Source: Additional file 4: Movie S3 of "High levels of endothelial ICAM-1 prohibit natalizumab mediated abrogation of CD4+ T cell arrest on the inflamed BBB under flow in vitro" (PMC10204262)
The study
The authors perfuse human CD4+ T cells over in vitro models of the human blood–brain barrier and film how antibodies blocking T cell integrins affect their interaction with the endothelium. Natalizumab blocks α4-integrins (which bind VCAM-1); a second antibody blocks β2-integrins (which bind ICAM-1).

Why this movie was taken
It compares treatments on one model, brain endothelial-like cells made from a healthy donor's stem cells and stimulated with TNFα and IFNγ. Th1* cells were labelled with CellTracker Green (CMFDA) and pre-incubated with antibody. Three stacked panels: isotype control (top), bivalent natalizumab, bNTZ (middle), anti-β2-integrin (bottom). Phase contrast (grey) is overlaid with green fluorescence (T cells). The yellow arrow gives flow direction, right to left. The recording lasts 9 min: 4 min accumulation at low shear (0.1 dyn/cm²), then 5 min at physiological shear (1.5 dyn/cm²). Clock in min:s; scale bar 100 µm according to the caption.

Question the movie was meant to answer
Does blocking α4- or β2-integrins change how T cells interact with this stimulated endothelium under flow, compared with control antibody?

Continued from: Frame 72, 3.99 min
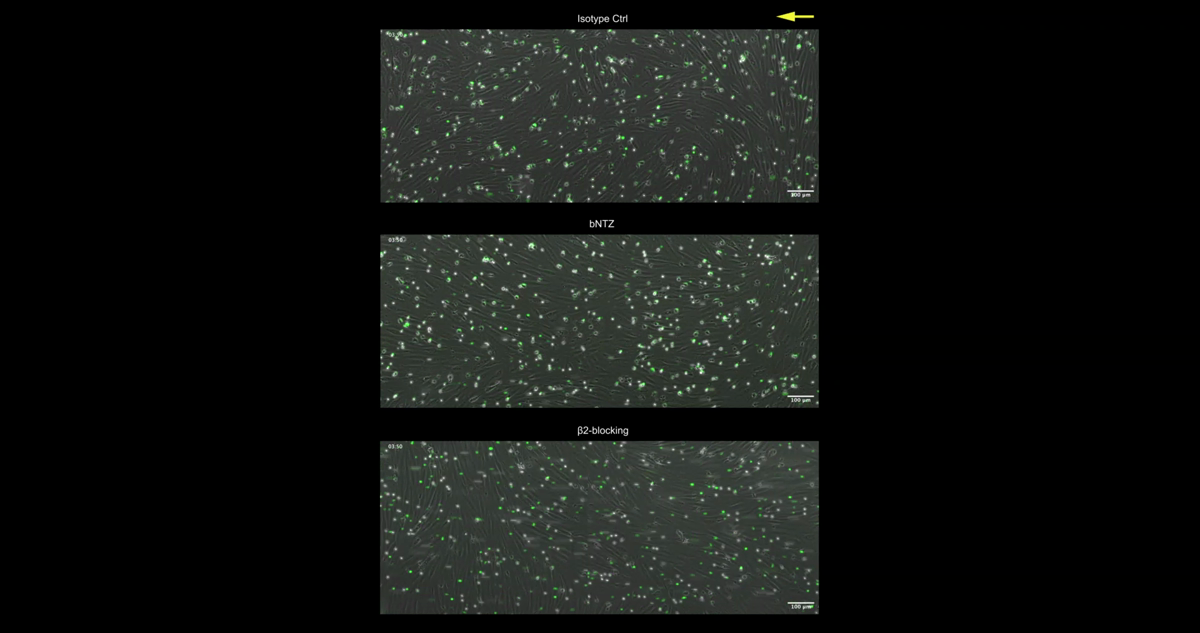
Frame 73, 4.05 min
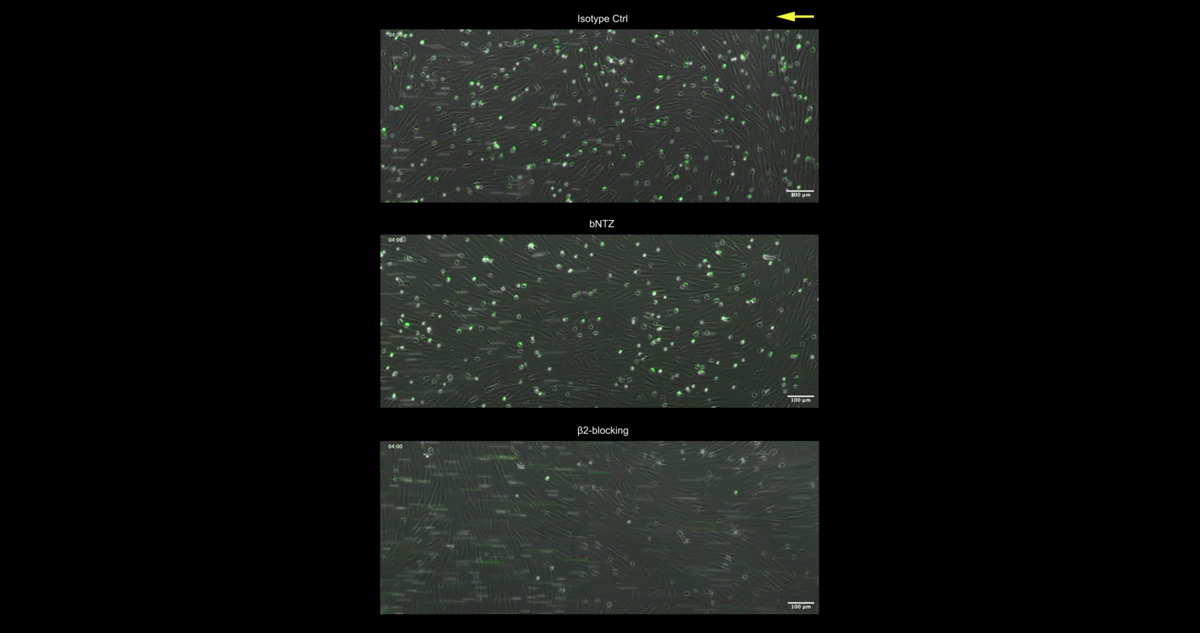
The rise in shear has now reached the T cells (clock 04:00), and the stronger drag strips away those without firm bonds. The β2-blocked field, nearly as crowded as the others 10 s earlier, loses nearly all its compact Th1* cells. Long streaks along the flow replace them as detached or free cells are carried off, and only a handful of labelled cells stay compact. This confirms that its earlier density reflected supply rather than adhesion. α4β1, though not blocked, cannot anchor most of these cells on whatever VCAM-1 this sheet displays.

Control and bNTZ cells lose mainly the small bright dots, while most outlined cells and the long-lived bNTZ cluster keep their places, supporting outline as the better guide to arrest. Of the labelled cells that had just held for 10 s, about nine in ten controls and eight in ten bNTZ cells survive the step. Without α4, β2-integrins, probably LFA-1 on ICAM-1, can therefore hold many cells against the first increase in drag. The bNTZ field is sparser than the control, with roughly a quarter fewer labelled cells, so α4 may still contribute, but one sample cannot show whether these bonds last or whether cells will crawl.

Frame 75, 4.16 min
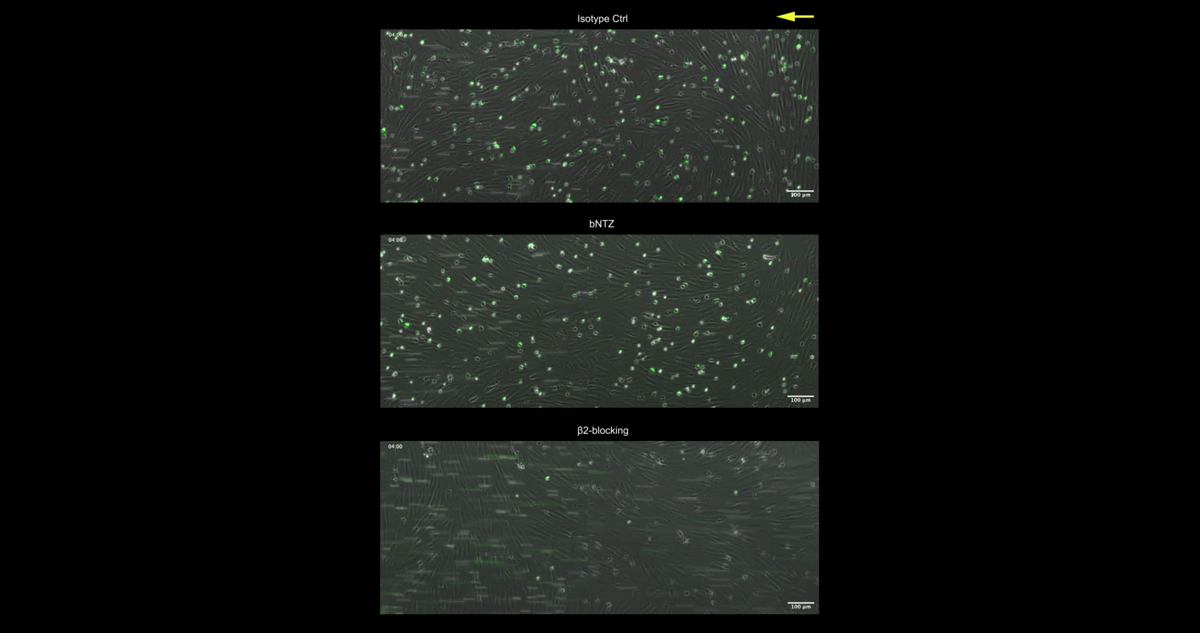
The T cells have not been sampled again: the clock still reads 04:00 in all three fields, and even the Th1* cells streaked by flow lie exactly where they were. No biological time has passed, so the unchanged outlined control and bNTZ cells do not yet show that their bonds last under physiological shear.

The same sample does allow one refinement. In the β2-blocked field, many of the remaining compact bodies carry little or no CMFDA signal, so some may be rounded endothelial cells or debris rather than T cells, although weakly labelled T cells are also possible. The truly arrested β2-blocked population may therefore be even smaller than it looks. The next samples must show whether bNTZ cells, probably held by LFA-1 on ICAM-1, stay put as long as controls, or let go gradually without α4.

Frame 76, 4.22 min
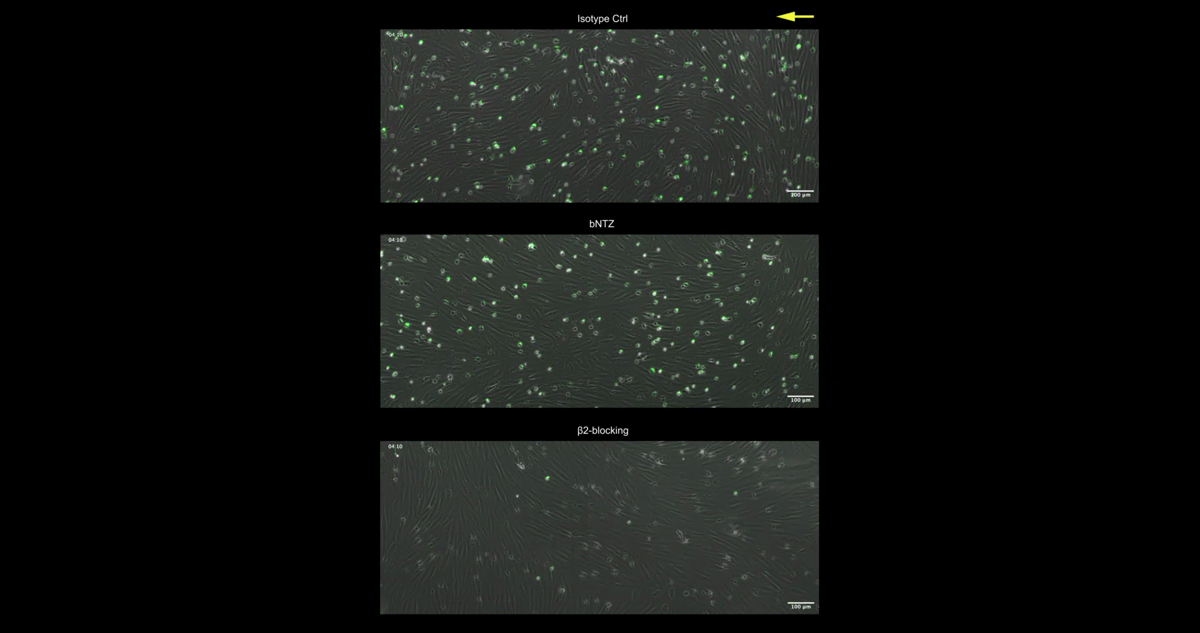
The stronger flow has now cleared the free Th1* cells, leaving only those the endothelium can hold. By 04:10 almost all the streaks present at 04:00 are gone from all three fields, probably because the chamber has been flushed of suspended cells, though faster cells could also blur beyond detection. If supply has largely ended, later losses should mainly reflect failing bonds.

Most control and bNTZ cells keep their exact places, including the long-lived bNTZ clusters, so their bonds have withstood about 10 s of raised drag without large-scale release. α4 blockade is not entirely without cost: about a quarter of the labelled bNTZ cells that were holding just before the shear rise are now lost or displaced, against about a tenth of controls, and the field has roughly 30% fewer labelled cells. A modest α4 contribution to bond strength would explain this, but so could a difference between two single fields.

The β2-blocked monolayer is nearly bare, with only about five clearly labelled cells still holding, all of them already in place before the shear rose. Many unlabelled compact bodies also stay exactly in place, and most were there in the first 30 s, so they belong to the endothelial sheet. The sheet itself is intact, so T cell anchorage failed, not the monolayer.

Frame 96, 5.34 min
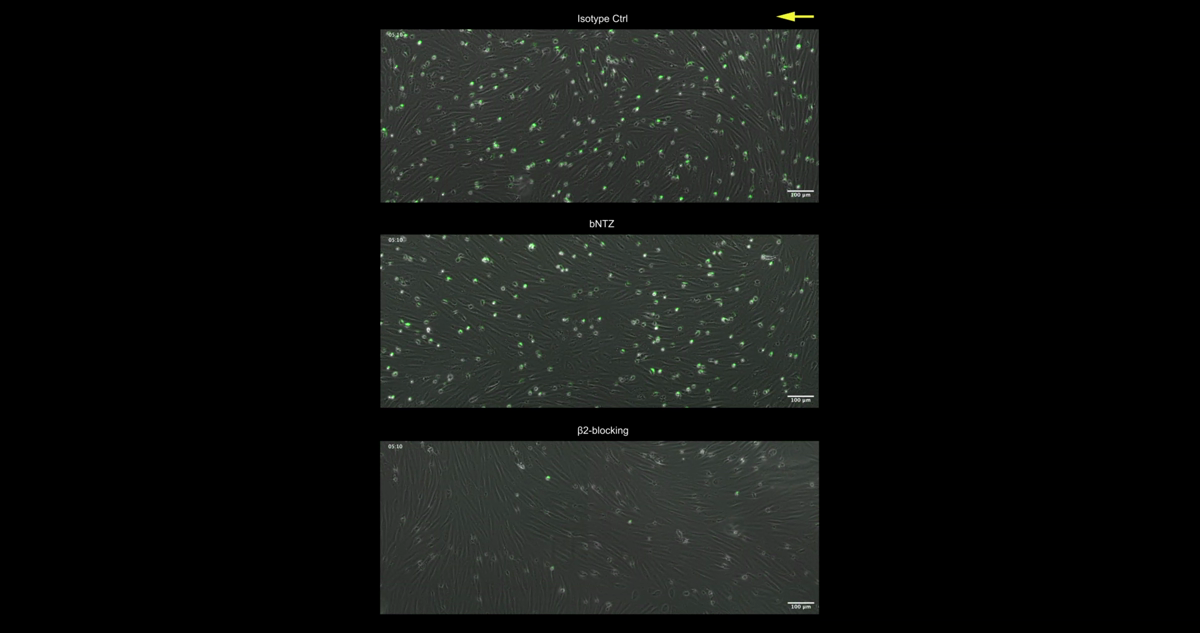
Arrested Th1* cells now keep their hold for a full minute under physiological shear (clock 05:10), where β2-integrins can work. Most outlined control and bNTZ cells, including the long-lived bNTZ cluster, remain within about half a cell width of their 04:10 positions, with only scattered losses. Without α4 there is therefore no progressive collapse, so LFA-1 on ICAM-1 is probably enough to keep many already captured cells attached.

Some of the held cells are changing state. In both fields a few rounded, halo-bright cells lose their halo while keeping their CMFDA label, and in at least one bNTZ cell the label stretches into a thin strip along the endothelial grain. These cells are flattening onto the sheet or beginning to push into it; in mouse brain endothelium a turn from phase-bright to phase-dark marks crossing (PMC11999694).

One strongly labelled control cell lets go after 04:40 and moves about 65 µm downstream by 05:00, a few µm per second, then pauses beside another cell. That is far too fast for crawling, so it slipped or rolled and bonded again.

With β2-integrins blocked, one of the few labelled cells disappears by 04:40, while the others hardly move. α4β1 or incomplete blockade may hold these exceptions.

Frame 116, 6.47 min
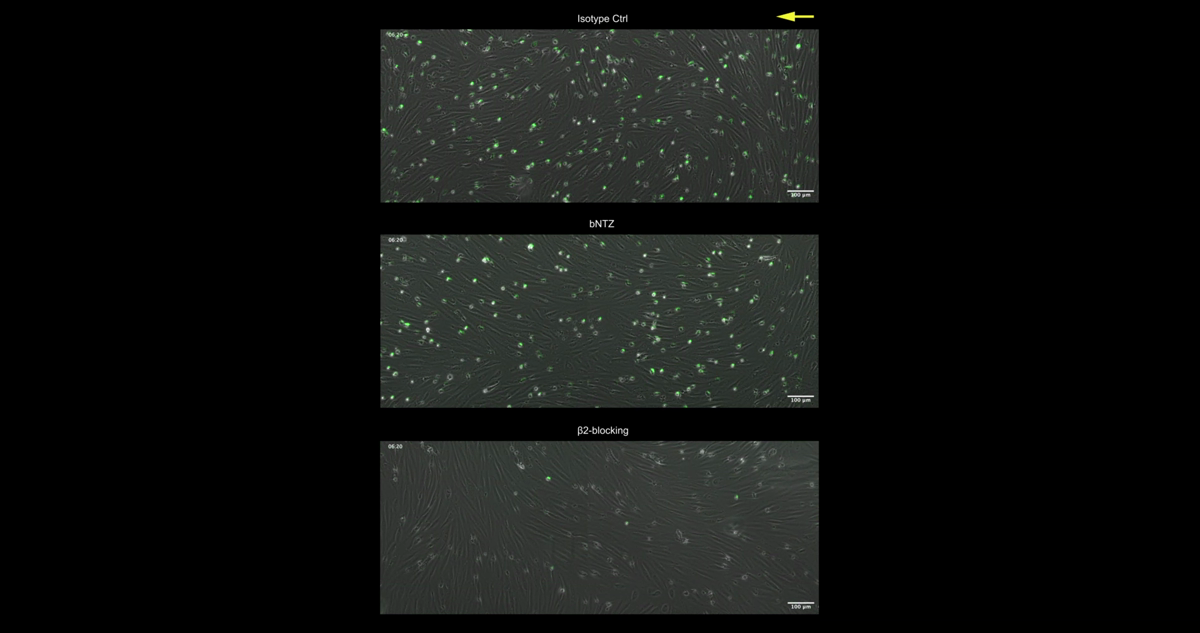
The arrested Th1* cells still resist physiological shear, now more than two minutes after it began (clock 06:20), and some are shifting slowly on the endothelium. Most control and bNTZ cells, including the long-lived bNTZ cluster, move only a few µm from their 05:10 positions, with only scattered losses and no renewed supply. α4 blockade therefore still causes no delayed release, as expected if LFA-1 on ICAM-1 carries the load. The control cell that slid and re-bonded is an exception: it lets go again before 05:20, so its second contact lasted only about 20 s.

More cells now turn from halo-bright to dark and flat while keeping their CMFDA label, about one in six of the initially bright labelled cells in both the control and bNTZ fields. They are probably spreading tightly or starting to cross beneath the endothelium, a step that in other work relies on LFA-1 (PMC6527389); resolution here does not show which side of the sheet they lie on.

Small, gradual displacements, about 10 µm in the most mobile cells, suit slow crawling or probing. In the β2-blocked field all four remaining labelled cells persist, but one has edged downstream and another across the flow. Drag alone does not readily explain sideways movement, so that cell is probably motile, using α4β1 or incompletely blocked β2.

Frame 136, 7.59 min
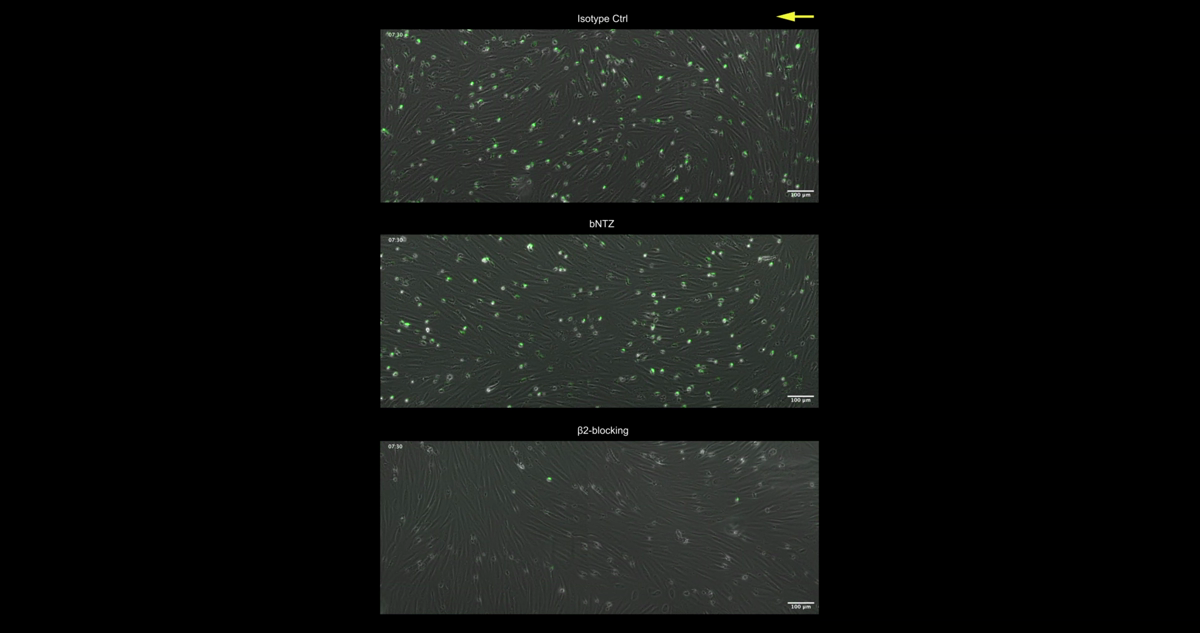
The Th1* cells keep their β2-dependent hold for a further 70 s, to about 3.5 min of physiological shear (clock 07:30). Nearly all control and bNTZ cells can be matched to their 06:20 positions, with shifts mostly within a cell width. With α4 blocked, even isolated bNTZ cells stay attached, so their hold does not depend on clustering with neighbours. LFA-1 on ICAM-1 probably carries this load, renewing bonds as individual ones break.

The flattening seen earlier continues. About a fifth of the initially halo-bright labelled cells have now gone dark, leaving only a CMFDA crescent or strip lying along the endothelial cells, with or without α4. This fits tight spreading or early crossing, so part of the arrested population appears to be advancing rather than merely holding.

The small β2-blocked population shrinks again. One dim labelled cell, slipping slowly downstream since before 06:20, holds until 06:30; at 06:40 a rounded body still lies slightly farther downstream but its label is missing, and by 06:50 both are gone. It probably let go between the two exposures. The strongest labelled cell stays put and another shifts slightly across the flow. Thus α4β1, or incompletely blocked β2, can occasionally hold a cell for minutes but less reliably. Little sustained crawling is evident in any field.

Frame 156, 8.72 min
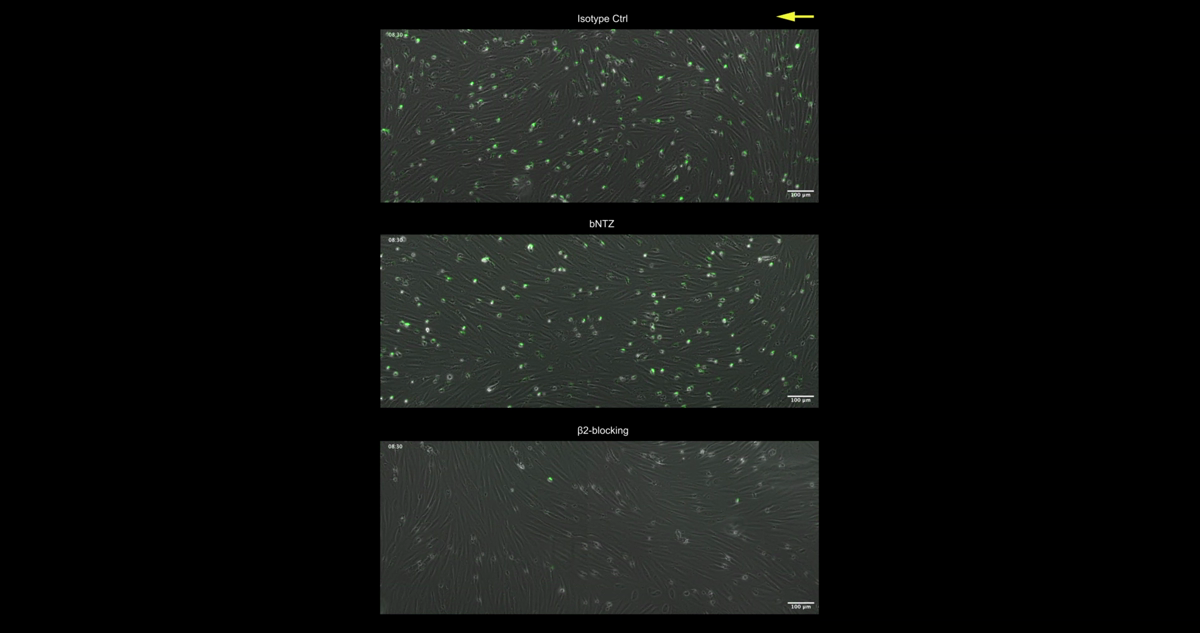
The attached Th1* cells have reached a nearly steady state of attachment, about 4.5 min into physiological shear (clock 08:30). Over this minute almost all control and bNTZ cells stay within a few µm of their places, including the long-lived bNTZ cluster, and there is no wave of release. Blocking α4 therefore leaves lasting arrest largely intact on this stimulated endothelium. β2-integrins carry the load, probably mainly LFA-1 on ICAM-1, although the antibody alone does not identify which family member.

In the β2-blocked field, the three remaining labelled cells, one of them dim, all hold. Its losses thus came overwhelmingly at the shear rise, as expected if most cells never formed firm bonds, while a rare subset did, through α4β1 or incompletely blocked β2.

Beneath this steadiness, about a quarter of the initially halo-bright control cells and a fifth of the bNTZ cells have gone flat and dark while keeping their label, so α4 blockade does not obviously prevent this step. They are probably tightly spread or part-way through crossing. Related assays follow T cells for about 30 min of physiological shear to capture diapedesis (PMC8121105), so this recording would catch only its start and leaves any α4 role in initial capture or completed crossing open.

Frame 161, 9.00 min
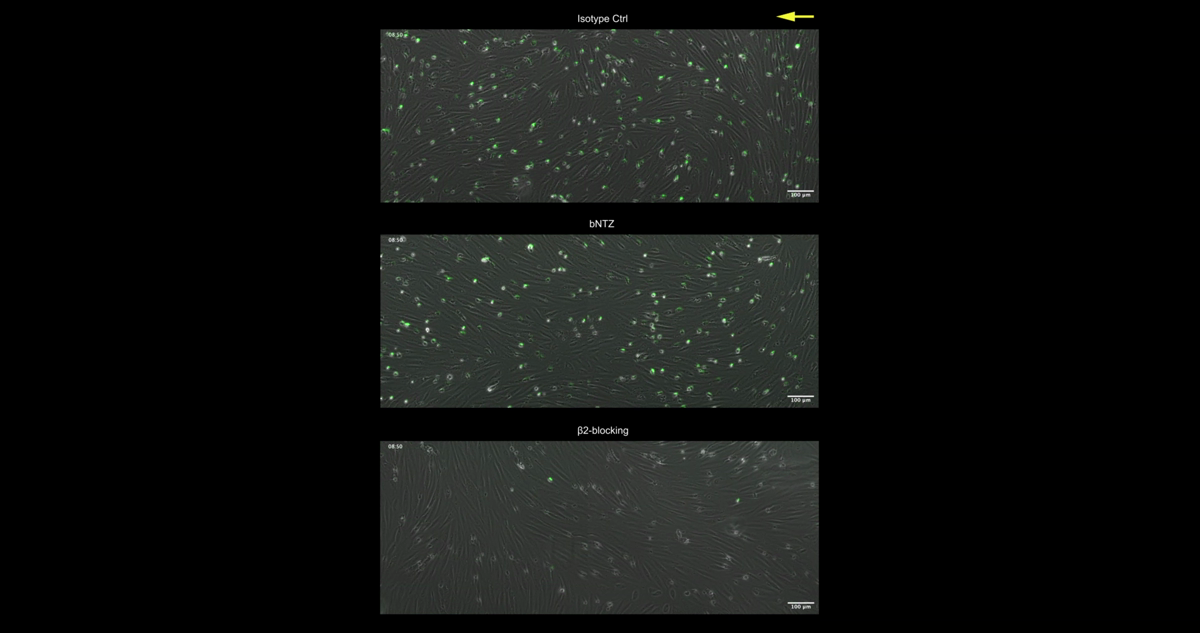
The attached Th1* cells end the recording in the same state, with no visible release in the last 20 s (clock 08:50, almost 5 min into physiological shear). Control and bNTZ cells, including the long-lived bNTZ cluster and the flattened, halo-free cells, hold their places, and the three labelled β2-blocked cells, one of them dim, also remain.

For this endothelium, the movie's answer is that β2-integrins are needed for most shear-resistant arrest, whereas blocking α4 leaves it largely intact. Probably, LFA-1 on ICAM-1 carries the load. The small α4 effect has two possible causes the movie cannot separate: β2 bonds may compensate, or this monolayer may display too little VCAM-1 for α4β1 to matter. The same study's film on pure proteins shows that α4β1 can hold most Th1* cells through this shear rise on a VCAM-1 coating, and that natalizumab abolishes it. Scarce VCAM-1 here would therefore explain why unblocked α4β1 rescued so few β2-blocked cells. These are single fields, so the modest control–bNTZ difference needs counts from replicates.

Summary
Th1* cells must be captured by the inflamed endothelium and then form integrin bonds that outlast drag. During low-shear accumulation (00:00–03:50), all three monolayers became similarly crowded. Control and bNTZ cells built up a holding set, often dull-centred and outlined, beside a changing set of small bright dots. By 03:50, about three-quarters of labelled control cells and over half of bNTZ cells kept their places for 10 s, against about one in twenty β2-blocked cells, so density there mainly reflected supply.

At 04:00 the shear rise swept away nearly all β2-blocked Th1* cells, leaving about five labelled ones by 04:10. Control and bNTZ fields lost mostly the small dots. Their remaining cells then held to 08:50 with scattered losses, usually within a few µm per minute. Three labelled β2-blocked cells remained at the end, one of them dim. From 04:10 on, roughly a quarter of initially halo-bright control and bNTZ cells turned flat and dark while keeping their label, probably spreading tightly or starting to cross.

β2-integrins, probably LFA-1 on ICAM-1, thus provide most of the lasting hold. The endothelial sheet stayed intact, so T cell anchorage failed, not the monolayer. Completed crossing could not be judged.

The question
Blocking β2-integrins strongly reduces shear-resistant arrest on this stimulated endothelium, whereas blocking α4 leaves it largely intact. The β2 effect is clear: at 03:50 the β2-blocked field is nearly as crowded as the others, but at 04:10 it is nearly bare of labelled T cells and stays so to 08:50, while many control and bNTZ cells persist. The α4 answer is partial. After the shear rise the bNTZ field has about 30% fewer labelled cells than control, and more of its held cells were lost at the step (about a quarter against a tenth), but single fields cannot establish a modest effect. VCAM-1 levels are not shown, and completed crossing is unresolved. In the same study's film on pure proteins, each antibody removes almost all cells from its own ligand, so gross failure of blockade is unlikely. Overall, the movie answers its question partly.

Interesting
1. A few β2-blocked cells resist physiological shear for minutes, and all were already in place before it rose. They could be a subset with highly active α4β1, or incompletely blocked cells. Their persistence is clear, the cause unknown. Adding natalizumab to the β2 block, with antibody occupancy and VCAM-1 staining, would separate these.

2. One control cell moved about 65 µm downstream between 04:40 and 05:00, paused beside another cell for about 20 s, then left. It may have re-bonded weakly at an adhesive patch or against its neighbour. I am confident of the track, less of the cause. Imaging at one frame per second with ICAM-1 staining, and mapping where cells re-arrest, would test this.

3. Arrested cells crawled little: over nearly five minutes most moved less than a cell width, with no bias up- or downstream, yet many flattened and lost their halo. They may cross close to where they stop. In mouse brain endothelium, high ICAM-1 suppresses crawling and favours crossing through the cell body (PMC8121105). Confocal imaging of T cell depth with a junction marker, at varied ICAM-1, would test this.

